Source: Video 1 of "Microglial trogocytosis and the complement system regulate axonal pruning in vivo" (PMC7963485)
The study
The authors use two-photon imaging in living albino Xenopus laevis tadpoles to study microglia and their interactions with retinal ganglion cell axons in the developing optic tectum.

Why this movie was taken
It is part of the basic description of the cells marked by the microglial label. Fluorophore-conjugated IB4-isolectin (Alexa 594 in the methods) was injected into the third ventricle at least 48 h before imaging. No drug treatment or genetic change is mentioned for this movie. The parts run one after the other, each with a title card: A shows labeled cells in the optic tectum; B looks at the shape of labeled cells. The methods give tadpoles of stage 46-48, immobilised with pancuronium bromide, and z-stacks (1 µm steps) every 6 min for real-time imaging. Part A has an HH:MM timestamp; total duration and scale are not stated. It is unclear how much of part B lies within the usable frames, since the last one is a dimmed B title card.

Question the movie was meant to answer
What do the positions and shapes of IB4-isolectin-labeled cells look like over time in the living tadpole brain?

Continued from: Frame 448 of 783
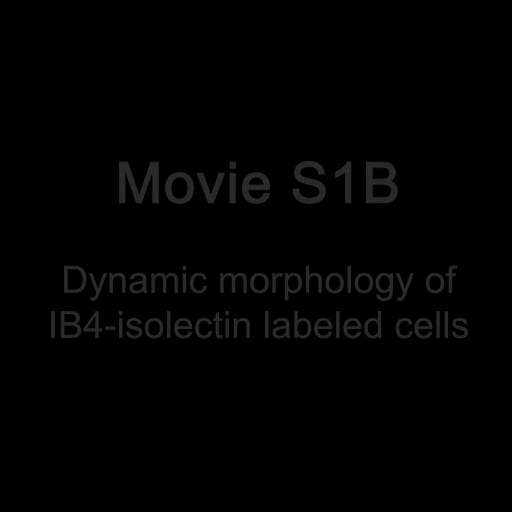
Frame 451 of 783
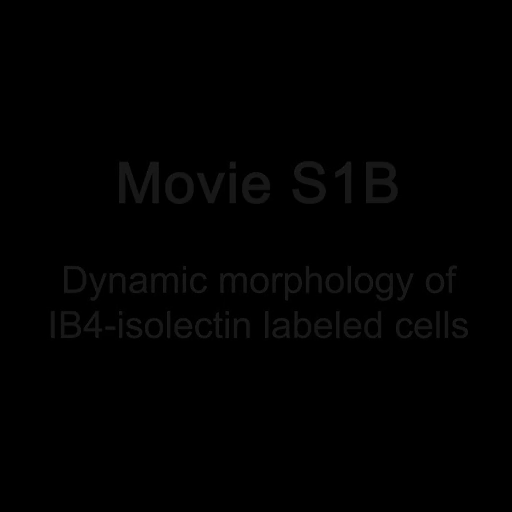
The labelled microglia remain out of view, with only the last trace of the part B title card on screen. No biological time passes, and part A's picture of crawling cells that change shape is neither strengthened nor weakened. The fading belongs to the card and does not report lectin loss.

One limit on that picture remains. IB4-isolectin shows only cells that bound or took up enough dye, so microglia that the injected lectin reached poorly could be present but unseen. The sparse spacing in part A is therefore a minimum estimate of microglial density, and the movement seen describes the labelled cells, which may not represent every microglial state in the tectum.

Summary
Microglia in the tadpole optic tectum, marked by IB4-isolectin, behave as sparse, independently crawling cells that change shape as they move. At 00:00 they are separate elongated, irregular or rounded profiles. By 01:00 the spindle has abandoned its trailing process and another cell has entered from the field edge; by 02:00 most of that cell has turned back to the edge. Between about 01:24 and 02:00 the central cell extends an arm at a sharp angle and moves much of its body into it. The same sequence recurs, for example at 05:00–06:00 and 10:54–11:12: a thin process leads, the body follows, and a lobe or beaded remnant is drawn up behind. Direction is not fixed: the central cell reverses after 04:00, and the 10:54–11:12 surge runs back over the track that cell lay on around 09:00, with its old tail as the new front. Rounding often precedes another move. Cells are still changing shape at 12:06. Probably actin extends processes, adhesion selects one, and actomyosin contraction hauls the body and nucleus through narrow gaps; none of these is labelled. After its card, part B shows rotating three-dimensional views of a labelled cell at two fixed times: compact with one short extension at 0 min, and long with several slender processes at +120 min.

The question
The movie answers it largely. Labelled cells lie apart in the tectum, shift position over tens of minutes while the surrounding puncta barely drift, and pass between rod, forked, lobed and rounded forms for about 12 hours, with no lasting trend toward rounding. Frames 97–328 show this; comparing 01:00, 06:30 and 12:06 (frames 136, 219, 328) shows how far the population rearranges, while the intervening frames show individual moves. Part B (from about frame 457) supports the change of form: its labels call the cell amoeboid-like at 0 min and primitive ramified-like at +120 min. The turning there is of the view, not of the cell, and nothing between the two times is shown; that both are the same cell at the same scale is implied, not stated. Mobility argues against fixed endothelium and supports microglia, though other macrophages could look similar. Tectal layer, speed in micrometres and fine-tip surveillance remain unresolved, as do moves in depth.

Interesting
1. Microglia may share or reuse preferred paths. Two converge on the same junction around 09:12, one later retraces its own track, and several enter along a similar lower route after 09:48. This could reflect gaps along radial glia, axons or vessels. Confidence is low to moderate, since crossings may be at different depths; label these structures and compare tracks with randomised ones.

2. Bodies pinch into lobes joined by beaded necks, then often rejoin, as when the 06:30 masses become one long body by 06:48. A stiff nucleus may limit passage through tight gaps. Confidence is moderate for deformation, low for the nucleus; image nuclear and membrane reporters together, and inhibit myosin II.

3. Two microglia appear to touch from 06:54 until at least 07:36, then withdraw by 08:00. Modelling of mouse retinal microglia gave direct contact a main role in cell spacing [PMC8608893], so contact repulsion is possible. Confidence is low: the contact lasted about 40 minutes, the long cell drew in processes at both ends together, and depth is uncertain. Score many encounters in three dimensions against withdrawals without contact, and ablate single cells to see whether neighbours fill the space.

